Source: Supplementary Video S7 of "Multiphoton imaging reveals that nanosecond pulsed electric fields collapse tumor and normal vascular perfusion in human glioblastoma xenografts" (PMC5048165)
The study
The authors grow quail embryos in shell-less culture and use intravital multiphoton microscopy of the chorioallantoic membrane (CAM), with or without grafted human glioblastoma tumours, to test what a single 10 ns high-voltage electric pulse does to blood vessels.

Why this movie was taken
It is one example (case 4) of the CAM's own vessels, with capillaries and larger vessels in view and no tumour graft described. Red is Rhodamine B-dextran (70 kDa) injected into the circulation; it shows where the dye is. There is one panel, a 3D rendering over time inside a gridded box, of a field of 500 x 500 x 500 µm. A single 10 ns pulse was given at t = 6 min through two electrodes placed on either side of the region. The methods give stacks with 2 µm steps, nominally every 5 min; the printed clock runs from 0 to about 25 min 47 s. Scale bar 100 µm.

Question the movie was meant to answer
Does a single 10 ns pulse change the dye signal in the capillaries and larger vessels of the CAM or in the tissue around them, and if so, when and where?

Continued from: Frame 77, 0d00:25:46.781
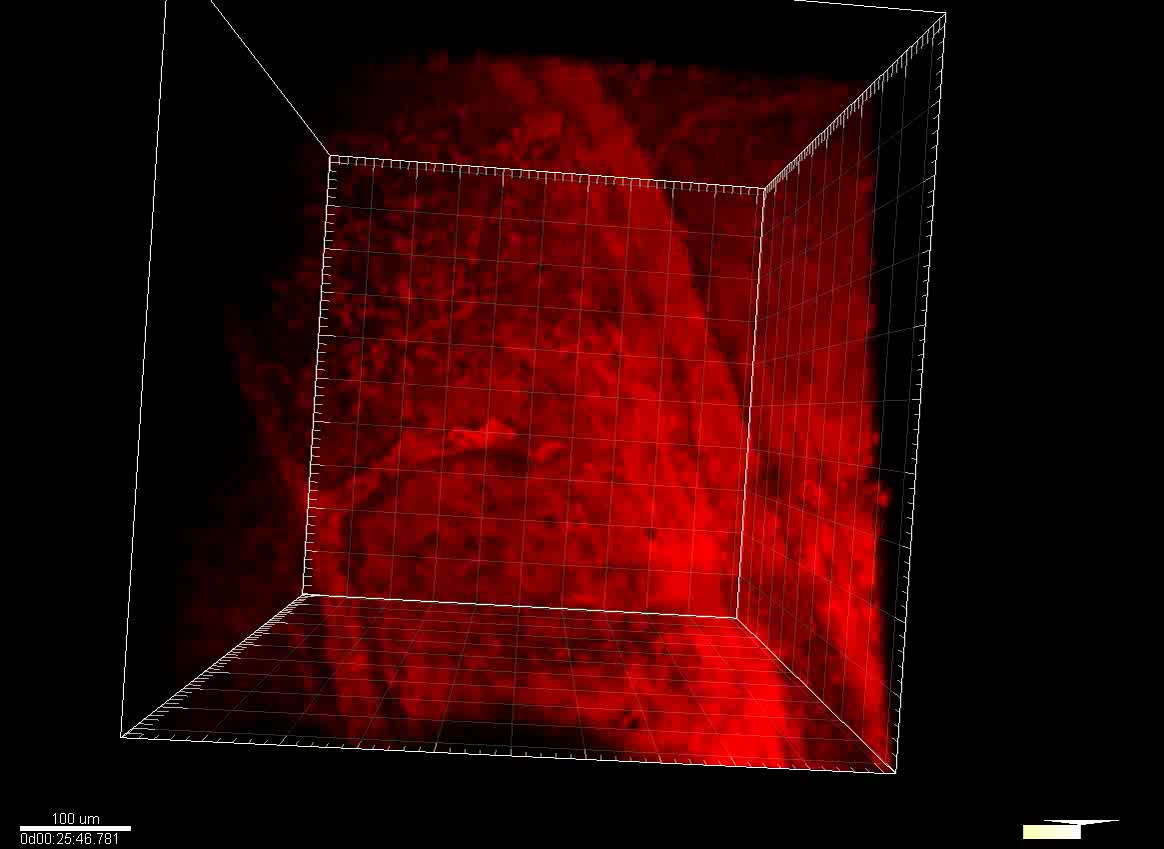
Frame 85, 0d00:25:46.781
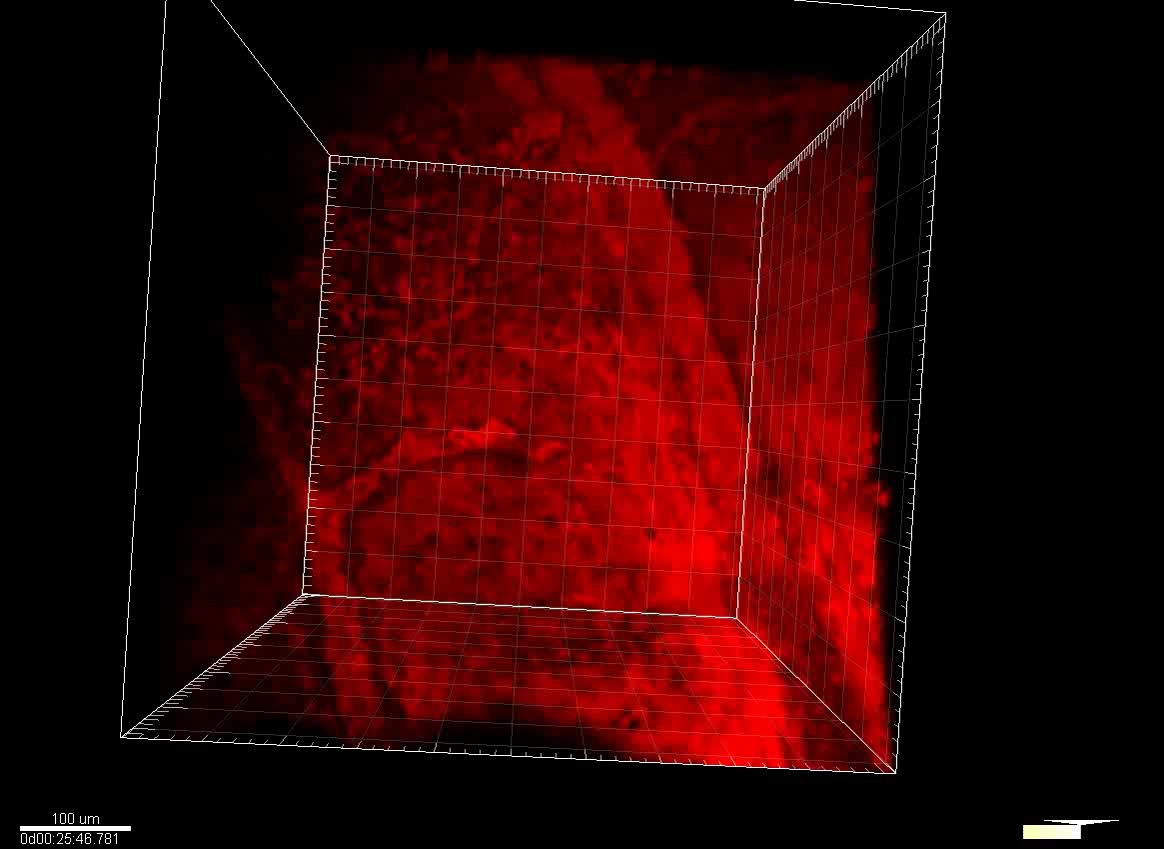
The membrane's vessels have had no further time to respond: the clock still reads 25 min 47 s and this is the same final volume. The matching arched branch, dye-filled tissue and dimmed wide trunk therefore do not show that the leak has levelled off or that the vessels have settled.

Dextran clears slowly from tissue, so the increase between the last two distinct stacks could come from continued leakage or from spread of dye already outside. Dye-poor bands remain along the inner edges of the second trunk and arched branch. Beside the second trunk, the band lies within the space its lumen filled before narrowing, as expected if a contracted wall or its sheath excludes dextran, though a neighbouring unfilled vessel or packed blood cells would look similar. Whether the endothelium reseals, or flow returns, lies beyond this recording.

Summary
The chorioallantoic membrane exchanges gas through a dense capillary sheet served by larger vessels. Flow depends on the embryo's heart and vessel tone, while endothelium retains plasma. At 0 min, capillaries and trunks were filled with dextran and the tissue islands between them were largely dark. At 6 min 27 s, around the nominal pulse, the trunks had kept their calibre; the larger vessels had dimmed and the tissue had moved. By 12 min 53 s, the wide trunk had narrowed to between a third and half of its calibre over most of its course, the second trunk was a faint strand about a third as wide as before, and the capillary mesh was fragmented. Smooth-muscle contraction with loss of inflow probably explains this, although passive collapse is possible. By 19 min 20 s, some branches and capillaries had partly refilled, and dextran had spread into tissue beside the still-narrow wide trunk. By 25 min 47 s, extravascular dye was widespread and the wide trunk had lost its bright, sharp lumen, leaving a dim band along its middle course. Lasting reperfusion and continuing leakage remain unproven.

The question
Partly. The dye signal clearly changed after the pulse in capillaries, larger vessels and tissue. Calibre was unchanged at 6 min 27 s; both vessel classes had lost much of their filled lumen by 12 min 53 s, when tissue haze was faint. Tissue dye was unmistakable beside the wide trunk at 19 min 20 s and reached most of the field by 25 min 47 s, strongest near that trunk's lower course. The timing fits a pulse effect, and two of the study's other pulsed membranes also show narrowing, capillary dye loss and then tissue haze, though their narrowing is already present in the stack stamped about 6 min. This movie alone cannot prove cause: it has one clearly pre-pulse stack, about six minutes between stacks, tissue movement and no sham-pulsed control. Flow was not measured either.

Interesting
First, the leak looks one-sided at 19 min 20 s, with about twice the signal or more on the wide trunk's inner flank, brightest a little way off the lumen rather than against it. This could reflect uneven field exposure, leaky neighbouring small vessels or a wall and sheath that hold little dye. I am fairly sure of the asymmetry, unsure of its cause. Reversing or rotating the electrodes and mapping the field would test it.

Second, the second trunk narrowed by about 70% and dimmed, while the wide trunk narrowed by about half along most of its length and stayed bright until 19 min 20 s. In mouse skin given longer pulses, arterioles narrowed by about 70% for at least 30 min and venules by about 30%, recovering by 14 min [PMC3464392]. An artery-vein difference is therefore possible, but depth and field differences compete and the wide trunk's upper course also narrowed strongly; confidence is low. Flow direction, smooth-muscle actin staining and calcium-channel block would help.

Third, dye loss from vessels preceded the obvious tissue leak, and partial refilling coincided with it. Delayed leakage after transient constriction is also reported in electroporated mouse skin [PMC4368817]. Returning pressure may expose damaged endothelium, or leakage may simply take time to accumulate. The order is moderately secure, the mechanism speculative. Faster imaging with blood-cell tracking, plus a second dextran of a different colour injected late, would separate these and show whether walls reseal.

